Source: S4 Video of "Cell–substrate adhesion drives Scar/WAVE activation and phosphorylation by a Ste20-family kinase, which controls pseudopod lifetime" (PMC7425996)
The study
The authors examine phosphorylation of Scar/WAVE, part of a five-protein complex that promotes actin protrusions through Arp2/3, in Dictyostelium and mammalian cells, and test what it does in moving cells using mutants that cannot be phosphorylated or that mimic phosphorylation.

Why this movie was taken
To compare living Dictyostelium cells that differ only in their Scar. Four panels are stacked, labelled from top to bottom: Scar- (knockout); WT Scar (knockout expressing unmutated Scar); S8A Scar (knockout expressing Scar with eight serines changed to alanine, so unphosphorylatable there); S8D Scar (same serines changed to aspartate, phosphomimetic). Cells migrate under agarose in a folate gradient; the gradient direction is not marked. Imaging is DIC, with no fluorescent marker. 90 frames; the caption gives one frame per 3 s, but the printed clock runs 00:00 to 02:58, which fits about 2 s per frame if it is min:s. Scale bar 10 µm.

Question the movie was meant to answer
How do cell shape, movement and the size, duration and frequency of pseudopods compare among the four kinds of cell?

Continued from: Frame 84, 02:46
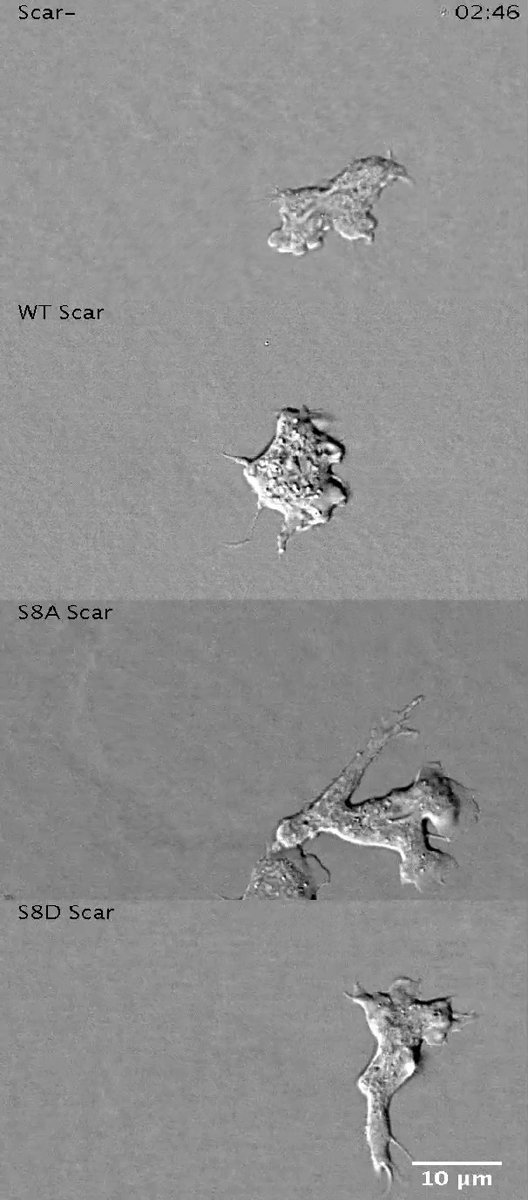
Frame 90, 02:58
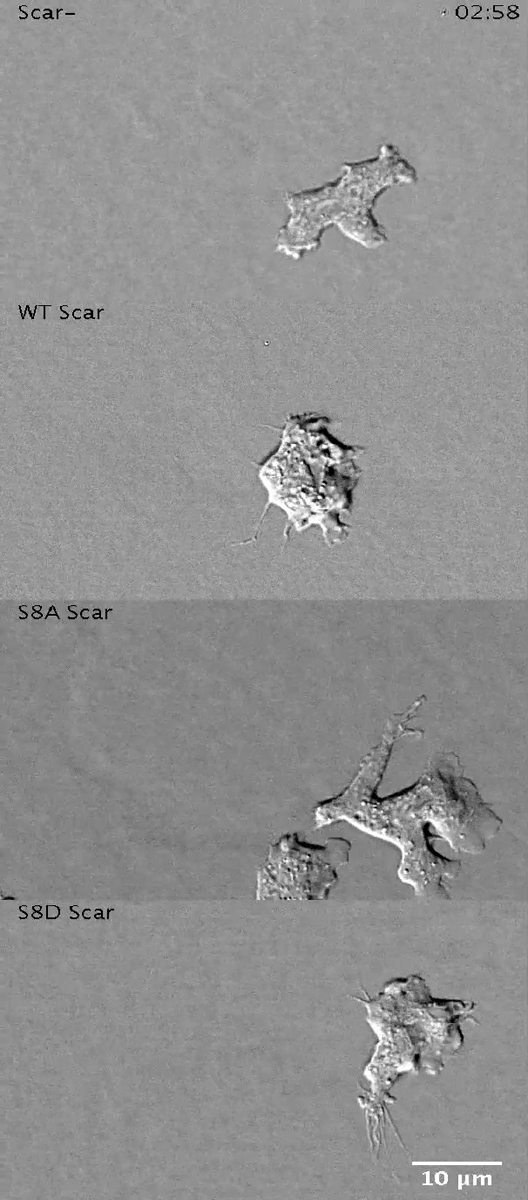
The S8D cell completes its switch to one front. Its abandoned arm thins, then collapses quickly after about 02:54, drawing in roughly 8 µm and leaving a brush of retraction fibres, so contraction has probably overcome the adhesions. New lobes spread along the body's near flank, perhaps helped by the returning cytoplasm.

The S8A cell's broad half stays split by its second cleft: the upper part fans into a smooth, thin lamella, gaining about 2.5 µm as the rear advances about 4 µm, while the lower part forms a smaller lobe and the old narrow lobe stalls. The rear lets go of the granular body and a clear gap opens between them. The S8A footprint, about 190 µm², is no smaller than at 00:58, so that body is more likely a neighbour than a piece pinched off.

The WT cell fills in the clefts between its lobes and shifts about 1.5 µm, still trailing a fibre. The Scar-null cell flattens its knobs into angular projections and moves only about 1 µm.

Across these single cells, S8A makes the largest fronts and sustains one longest, whereas S8D swaps smaller lobes and spikes, much as often as WT, yet travels as well. This suggests that phosphorylation tunes pseudopod size and lifetime rather than permitting them.

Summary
Dictyostelium cells crawl by pushing out Arp2/3-branched actin, normally switched on by Scar, while the rear detaches and contracts. All four cells travelled, by roughly 17 µm (Scar-null), 25 µm (WT), 27 µm (S8D) and 38 µm (S8A). The WT cell swapped lobes within seconds, rounded by 01:54, then rebuilt its front with blunt lobes that turned spiky. The S8A cell fed one lamella from the start, grew a second pseudopod from about 00:40 that withdrew from 01:36, and split its main front from 01:20 into a Y. One arm shrank to a strand by 02:46, while the other split again from about 02:10 and fanned out by 02:58. The S8D cell cycled through spikes and modest lobes, stretched between two ends at 02:30, then collapsed one into a fibre-trailing tail by 02:58. The Scar-null cell made short points, blunt projections and probable blebs. DIC shows shape, so Scar activity and myosin contraction are inferred.

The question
Partly answered. The S8A cell makes the largest fronts (its largest newly covered patch averages about 11 µm² per 6 s up to 01:48, against 7 in WT and S8D and 4 in the null), has the most elongated shape and travels farthest. About 88% of its fresh area is still covered 20 s later, against about 80% in WT and S8D. The S8D cell's fronts are smaller and spikier than S8A's (00:48, 01:32), but it turns them over much like WT and keeps pace with it. New patches appear at similar rates in the three Scar-expressing cells (2.4–2.9 per 6 s) and less often in the null (1.8), which travels least. This fits phosphorylation limiting pseudopod size and lifetime without being required for, or abolishing, protrusion. With one cell per genotype, differences in frequency and between S8D and WT are not settled. In other work on combined Scar and Abi mutants, the unphosphorylatable pair made fewer, longer-lived pseudopods, and complex patches lasted about 16 s against 11 s in WT and 9 s in the phosphomimetic pair (PMC8700165). A body, probably a neighbour, overlaps S8A's rear late in the movie.

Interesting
First, the S8A front splits around a nearly stationary cleft (01:20 to 02:14), one half withers, and the surviving half splits the same way. Scar may go inactive locally while the halves compete for complex or membrane. The splitting is certain, its cause a guess. In a companion movie of labelled Nap1, another S8A front also splits, with complex on both tips and little in the cleft. Imaging complex and F-actin together would show whether complex loss comes first.

Second, the S8D arm stretches, then draws in about 8 µm after 02:54, leaving a brush of fibres. Contraction may suddenly overcome adhesions, which suggests release helps decide which end wins. I am moderately sure. Labelled myosin II and adhesion markers, or interference reflection imaging, would show the order.

Third, the Scar-null cell mixes pointed and blunt projections (00:48, 02:14) with a lobe that bulges abruptly at 01:34–01:38 and then turns angular. It may combine WASP-driven actin with pressure-driven blebs, as reported for cells lacking Scar (PMC5800805). I am unsure how much each contributes. Labelled WASP and a cortical actin marker would separate them.

